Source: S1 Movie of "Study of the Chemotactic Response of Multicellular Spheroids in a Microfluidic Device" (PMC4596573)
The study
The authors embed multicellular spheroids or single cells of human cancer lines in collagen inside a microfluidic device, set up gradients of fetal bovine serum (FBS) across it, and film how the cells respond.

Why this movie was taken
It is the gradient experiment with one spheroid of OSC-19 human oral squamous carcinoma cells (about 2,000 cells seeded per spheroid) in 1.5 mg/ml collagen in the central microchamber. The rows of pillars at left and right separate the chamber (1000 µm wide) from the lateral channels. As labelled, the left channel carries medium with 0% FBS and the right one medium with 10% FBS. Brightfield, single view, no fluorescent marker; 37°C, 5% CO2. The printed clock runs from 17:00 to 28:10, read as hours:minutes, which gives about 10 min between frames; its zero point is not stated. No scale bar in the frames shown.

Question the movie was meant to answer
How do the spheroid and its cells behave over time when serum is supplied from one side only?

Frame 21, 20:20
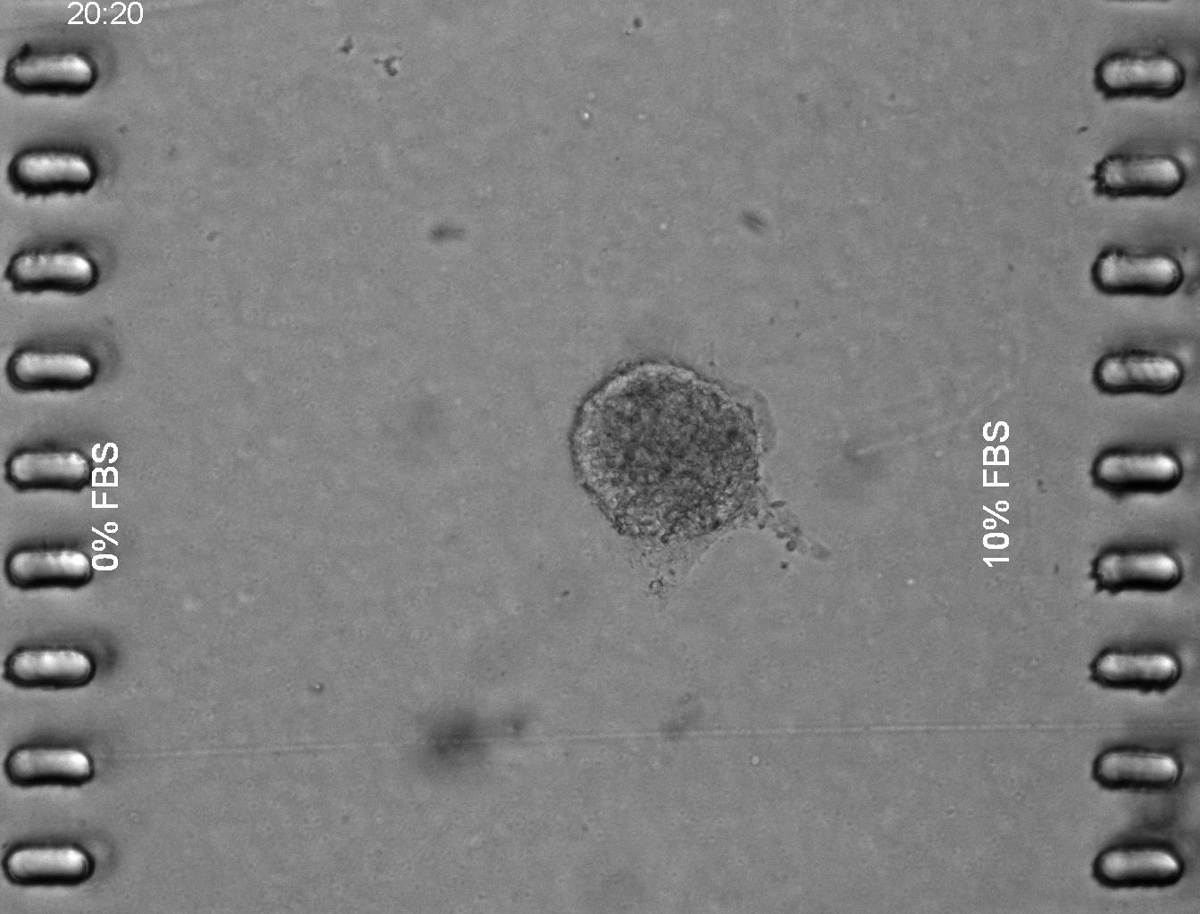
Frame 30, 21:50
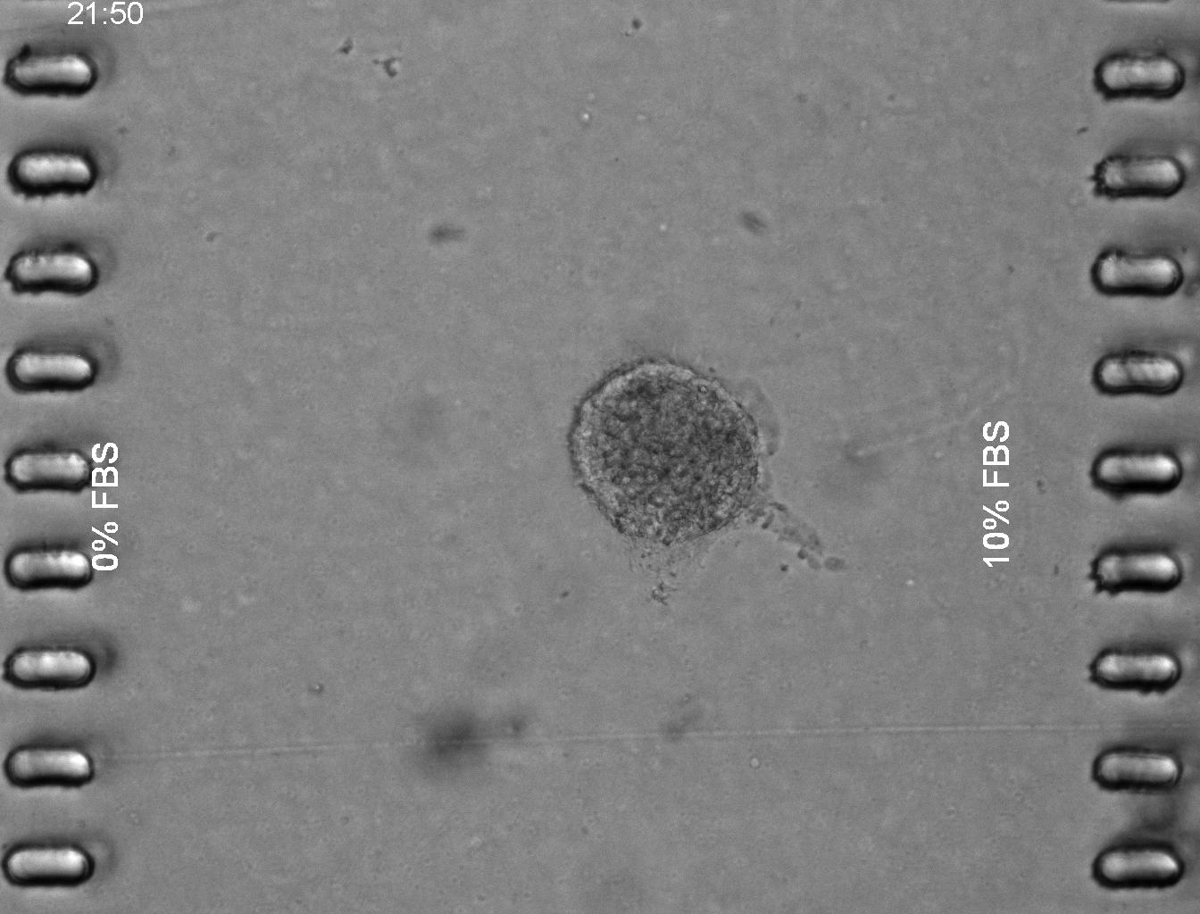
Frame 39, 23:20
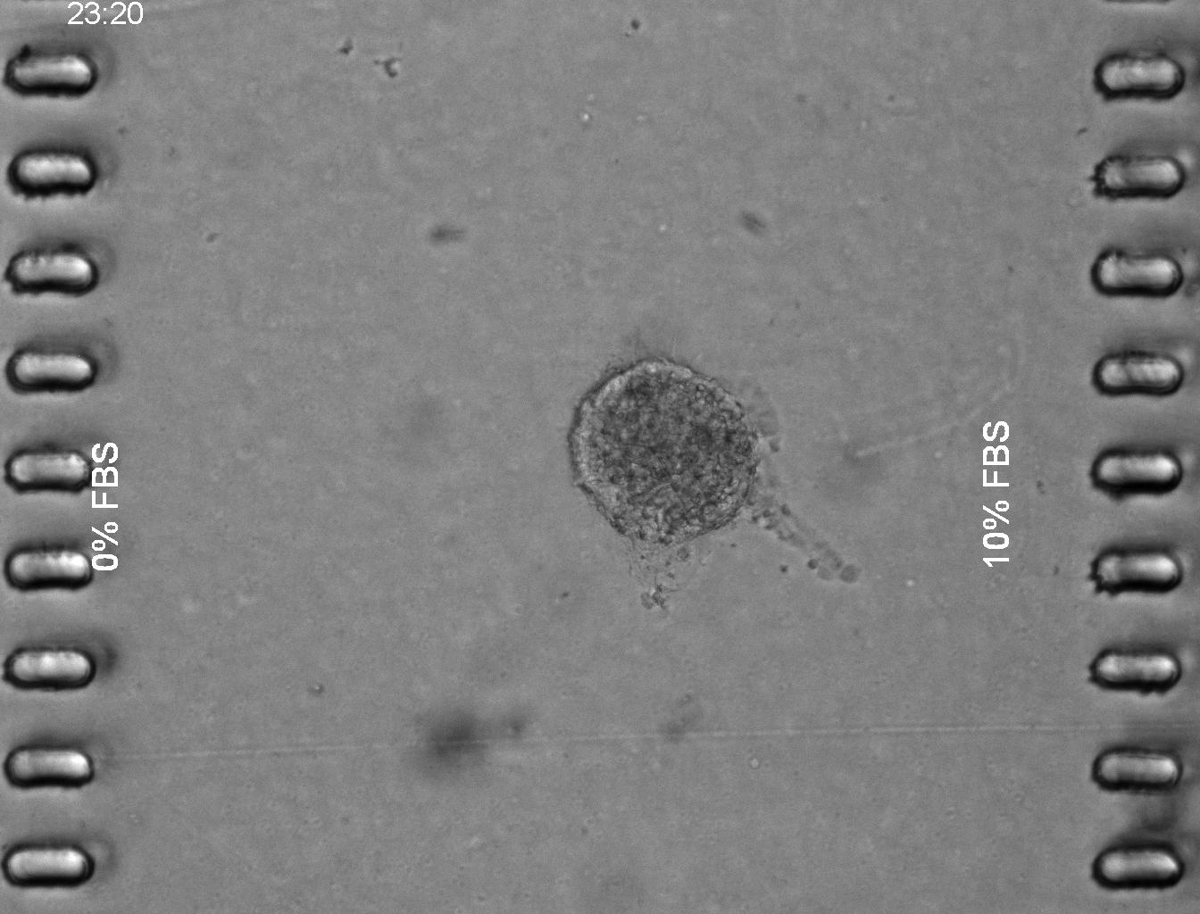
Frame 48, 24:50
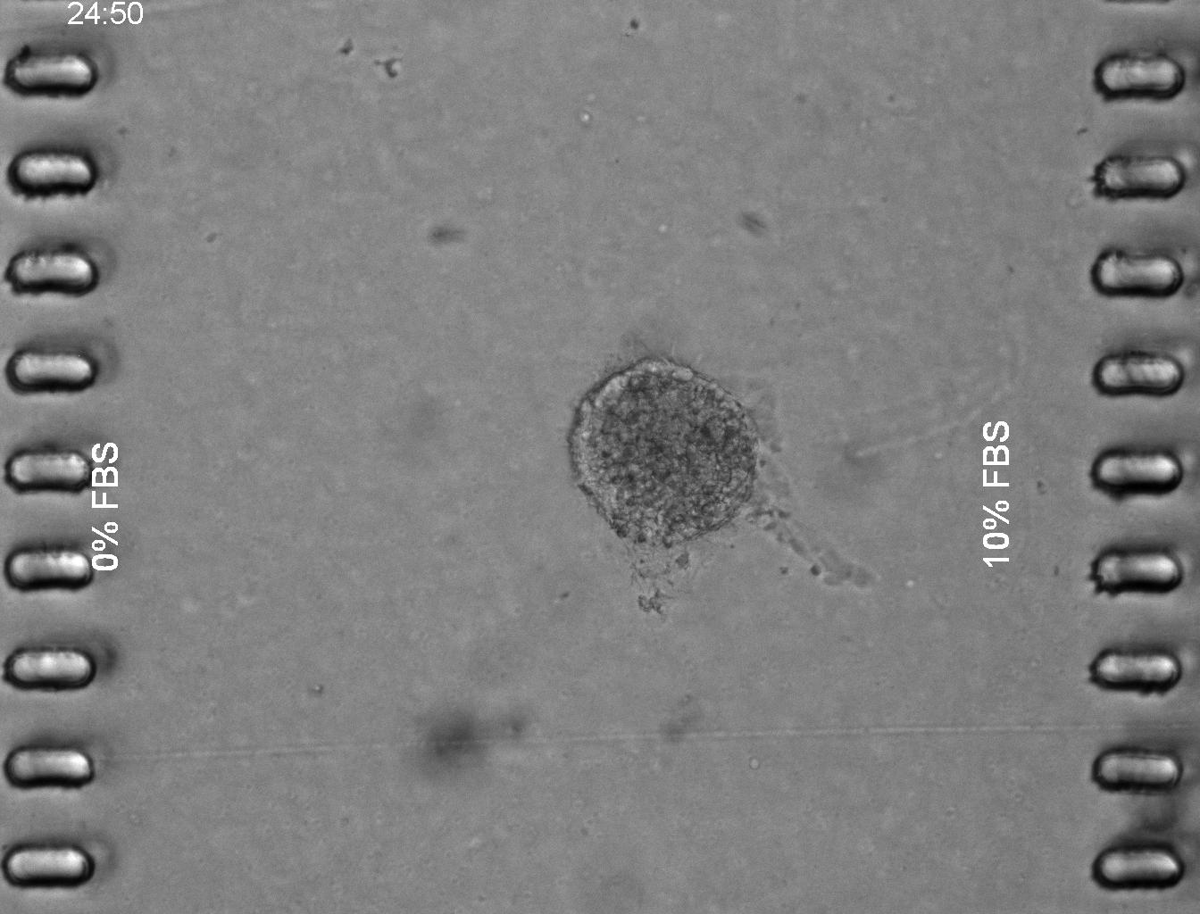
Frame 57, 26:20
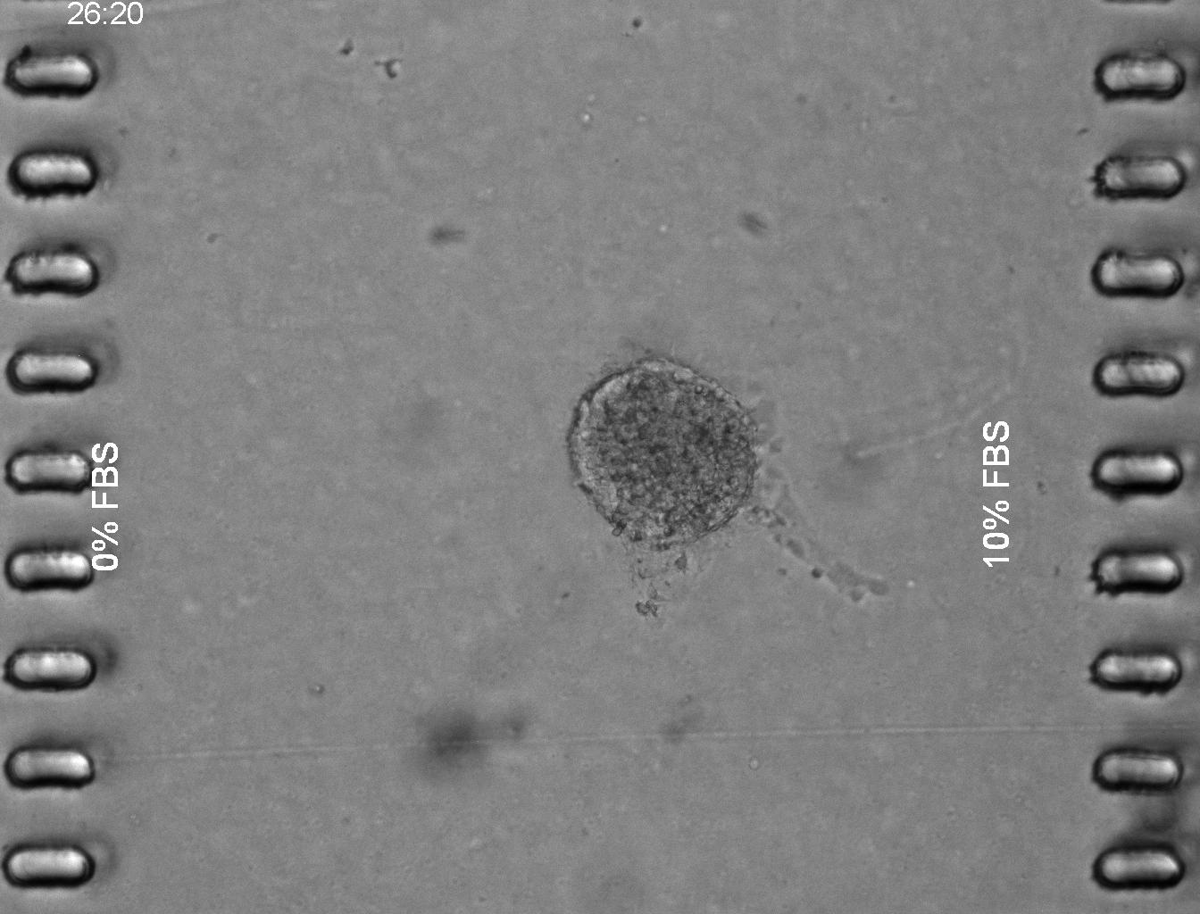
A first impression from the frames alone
A follower overtakes another cell, and the displaced body moves along the strand's edge and ends up apart. Seen: the follower with a dark spot covers about 30 µm while the leader covers about 14 µm (frames 30-39) and ends against the leader's rear. The small pale body that was second moves to the outer edge, travels nearly 30 µm by frame 57, juts sideways, and is a separate round body by frame 68. Inference: the opened track may hold only one cell abreast, so cells compete for it and the loser is squeezed out. That would make single-cell shedding a by-product of crowding, not of a programmed loss of adhesion. Alternatives are death or extrusion of a damaged cell, or cells crossing at different depths. Established: rearrangement within collective strands is known in other models, but expulsion of the displaced cell is less often followed.

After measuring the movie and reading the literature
One cell slides past a body beside it
In one strand of cancer cells invading collagen, the front of one cell slides past a smaller body on the strand's flank; that body later catches up and finally lies beside the strand, but nothing shows it was squeezed out of a one-cell-wide track, or was even attached before.

What cannot be tested comes first. This is one strand, in one focal plane, without labels, so depth, attachment and cell death are out of reach. The measurements that could be made go mostly against the proposed mechanism.

The passing itself is real. After registration on the pillars, the dark spot at the follower's front moves about 30 px along the strand over frames 30-39, while the leader moves 16 and the pale body 14. The spot passes the body at frames 34-36 in nine of nine threshold and smoothing settings and then meets the leader's rear. At frame 68 the body lies beside the strand, and Fig 6C shows it there, unremarked.

Crowding in a one-cell track does not follow. The body was never in file: from frame 22 it lay 12-21 px to one side of the spot. Follower and body lie side by side over about frames 34-64, so in projection the strand takes two abreast. After being passed, the body surges 30 px in frames 46-57, faster than the leader, and draws level with the follower's front edge. It leads the spot by 3-5 px, but the cell edge by less than 3 px, so I do not claim that it passed the cell again.

Nor is it clear that anything detached. The gap to the strand at the end, 7.6 px, matches the gap at frames 34 and 42 (7.2 and 7.1 px); steady contact is seen only at frames 48-56. Of two flank bodies that the spot passed, one moved outward and the dark sphere did not. The body is darker late in the movie, though unevenly, and it had been as round at frames 37-41.

My reading is a loosely associated flank body passed by a cell in the neighbouring lane. Some evidence cuts against it: the follower moves into line as the body goes outward, and the surge coincides with contact, so a push is possible. Death of the body is the main rival and remains open.

The two other movies hold no strands. The source text does not mention the event, and its times disagree with the movie clock, so I count frames. Changes of order within strands and single-cell loss linked to rearrangement are in print. What is left is one unlabelled example, a hint only. Labelled nuclei and membranes in 3D, with a death reporter, would settle it.

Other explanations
(a) Dying or damaged cell or fragment (about 20%). For: small; darker late (90th-percentile darkness 21-27 in nearly all samples after frame 50 against mostly 13-19 before) while P and pillar sharpness stay flat. Against: the darkening is uneven (19.1 at frame 63; 18-19 already at frames 27-35), and roundness is not new (aspect ratio 1.25-1.3 at frames 37-41, then 2.1-2.25 at 45-47, then 1.2-1.5). Area does not shrink. The paper reports over 95% viable cells. The test, a death marker, cannot be run.

(b) Competition for a one-cell-wide track with the loser expelled (about 6%). For: B ends outside after F straightens behind L. Against: abreast for about 30 frames, never in file, catches up after being passed, outward move about 30 frames after the pass, and only 1 of 2 passed bodies moved out. The test, track width by collagen imaging, cannot be run.

(c) Crossing at different depths without contact (about 8%). For: one focal plane, B faint at first. Against: B's speed changes while it appears to touch F. The 3D test cannot be run.

(d) B is a lobe or retracted rear of L or F (about 5%). For: faint bridge from B to L at frames 21-29. Against: a 5-20 px gap to L at all sampled times.

(e) Drift, focus or display artefact (about 1%): rejected.

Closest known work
Nearest: PMC11348062 (opened, passages): in 3D invading breast cancer strands, an energy-depleted leader is replaced and cells advance towards the front. Same: cells change order within a strand. Differs: labelled, many strands, and no flank body lost in the passages read.

PMC12410839 (opened, passages): strands in microchannels; most dissociations are single cells, and in the model rearrangement is necessary but not sufficient for rupture. Same: links rearrangement and confinement to single-cell loss. Differs: loss from the invading front in imposed channels.

PMC5437311 (opened, passages): leader cells detach from H1299 chains and the chain does not progress in 70% of cases. Differs: here the leader stays.

PMC9998089 (opened, passages): strand width in squamous carcinoma depends on proteolysis; no overtaking in the passages read.

PMC8860846 (search abstract only): extrusion of dying or excess cells from epithelia.

Left as new: only one followed example of a flank body passed, touched and left beside an intact strand, with its nature unknown.

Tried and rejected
Drift and global focus change as causes: rejected. My own first reading, that B clearly passed F again and was then newly dropped, was narrowed: against F's front edge it only draws level, and the end gap equals earlier gaps in 9 settings. Rounding as a one-time event before separation: dropped, since B was as round at frames 37-41. Single-setting outlines of F leak at frames 30, 52, 66 and 68; B's area before about frame 29 is unreliable. No repeat could be scored in S2, S3 or the second protrusion. Eight literature searches found no paper following a passed cell to expulsion; this does not prove absence.

